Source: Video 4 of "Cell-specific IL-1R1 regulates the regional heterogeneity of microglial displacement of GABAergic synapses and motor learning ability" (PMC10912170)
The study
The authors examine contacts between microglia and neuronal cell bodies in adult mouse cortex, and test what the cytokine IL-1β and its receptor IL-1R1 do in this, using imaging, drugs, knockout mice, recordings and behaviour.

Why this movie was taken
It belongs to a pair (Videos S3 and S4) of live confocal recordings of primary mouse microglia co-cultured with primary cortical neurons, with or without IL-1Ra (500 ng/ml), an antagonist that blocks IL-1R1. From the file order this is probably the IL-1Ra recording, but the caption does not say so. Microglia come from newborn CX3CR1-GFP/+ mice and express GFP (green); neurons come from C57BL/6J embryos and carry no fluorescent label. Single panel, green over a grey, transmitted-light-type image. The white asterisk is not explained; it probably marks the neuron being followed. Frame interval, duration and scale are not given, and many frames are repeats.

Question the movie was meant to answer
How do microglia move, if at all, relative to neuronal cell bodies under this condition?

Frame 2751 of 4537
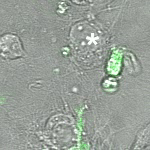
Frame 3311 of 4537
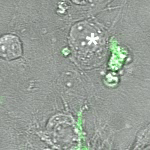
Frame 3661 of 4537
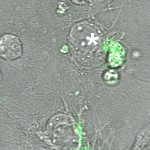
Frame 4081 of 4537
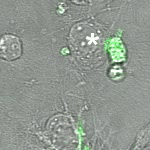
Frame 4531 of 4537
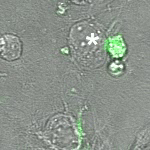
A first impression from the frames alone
The microglial front docks at or very near a small structure already present on the soma edge. Seen: a small unlabelled ring-like or granular structure sits on this side of the soma margin from frame 1 and is still visible after the join, near 2271-2718. The new GFP-filled tip grows toward it (3107-3366), then widens into a persistent lobe over the same stretch of margin (3495-4531). The notes treat the soma as a smooth target. Established: microglia can contact specialised sites on neuronal somata and also inhibitory boutons there. Inference: the cell may settle on a local feature such as a bouton, neurite base or membrane bleb. One docking event in projection could be coincidence, because the lobe had to land somewhere on the near flank.

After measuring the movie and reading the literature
Microglial lobe covers a speck on the neuron
In one filmed arrival, a crawling immune cell of the brain spread over the near side of a neuron and covered a small pre-existing speck there, but it met the neuron's edge below the speck first, so nothing shows that it aimed for the speck.

The tests that this claim needs come first. Docking at a chosen spot would need many arrivals compared with chance, z-stacks, and labels for the spot. None can be done here. The one test of targeting that could be run, which part of the soma edge the microglia reaches first, came out against it: at four of four thresholds the edge 12-30 degrees below the speck is reached before the speck.

The speck itself is real. Before the recording join, a small ring-like granule sits at the right edge of the marked soma with about twice the contrast of blank patches. After the join, where focus jumps, a dark speck with fine strands lies at the matching place. That it is the same object is inferred from position, since the image pattern matches no better than controls. Its nature is untested.

The arrival is also seen. The cell was already moving up this flank in the first half of the file. A thin new front appears around frames 3005-3065, leans left and lies beside the speck by about 3210-3310. Overlap with the soma outline starts near 3335, five to six pixels below the speck, and the lobe edge stays in place from about 3665. The final footprint includes the speck, but it takes up 38% of the near flank and 57% of a narrower reachable flank, so covering one given point is close to a coin toss. The cell's top also continues beyond the speck.

Some measurements go the other way. A rigid slide of the cell predicts contact at -34 to -49 degrees, lower than seen, so the cell made contact by active extension. The tip turned towards the speck, and the body slowed after contact. Local attraction or guidance along a neurite therefore remains possible, at low odds.

The sample is one arrival, in one plane. In Video S3 the microglia does not reach the marked neuron; S6 cannot resolve such features and S2 is a rendering. All six main figures were opened and none shows the culture; Fig. S4 does, but was not available. The text read scores direction, distance and speed, not landing sites. Mobile microglia settling on neuronal bodies is already published, as are specialised soma contacts.

Verdict: in this one arrival the speck is covered. A preference for it is not supported, and near-flank spreading is the likelier account.

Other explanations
1. Selective docking on a local feature (bouton, neurite base, bleb). About 8%. FOR: the speck pre-exists, the tip turns that way and the lobe stays. AGAINST: order of contact, offset, wide footprint, one event, no label.
2. Guidance along a fine neurite or strand that meets the soma there. About 9%. FOR: after the join strands lead up and right from this place, and the cell top later extends that way. AGAINST: strand faint, no adhesion or z data.
3. The lobe lies above or below the soma and touches neither it nor the speck. About 5% as the sole account, not excluded: one plane, no z-stack, a focus jump.
Drift is not the cause: under 0.5 px for the soma after the join. Threshold choice is not the cause.

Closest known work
Nearest opened for what is actually seen: PMC12782555 (opened), in which mobile reactive microglia migrate and pause to make body-to-body contacts with neurons, live in slices. Same: a mobile cell settles on a soma. Differs: prion disease; no landing-site feature in the passages read. PMC10912170 (source, opened): approach of microglia to somata in this same culture.
For the site-specific idea: PMC7840491 (opened; review of Cserep et al. 2020, whose own paper was not found), microglial processes at specialised somatic junctions with mitochondria, vesicles and P2Y12; differs in ramified processes and molecular markers. PMC4109015 (opened), activated microglia displace inhibitory terminals from somata by 3D electron microscopy; differs in fixed tissue and LPS, no arrival filmed. PMC13419375 (opened), microglia in co-culture reach labelled neuronal organelles; differs in labelled target.
Left as new: only that in one culture recording the covered stretch includes an unidentified speck, which carries no demonstrated meaning.

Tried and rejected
Order-of-contact test added at the check: came out against docking at 4 of 4 thresholds. Pattern correlation to prove the speck is the same object across the join: failed (0.31, within controls; positive control 0.68). Margin-texture ranking: 94th percentile before the join, 52nd after, the latter confounded by the microglial halo and an attached green body. Coverage test in a check was wrong (a zero-iteration dilation filled the image) and was redone in a check. Rigid-slide null kept; it counts against simple drifting contact. Other GFP bodies were already near somata at frame 1 and give no second arrival. Cannot be run here: many arrivals against random margin positions, registered z-stacks, staining for VGAT, gephyrin, Kv2.1 or P2Y12.

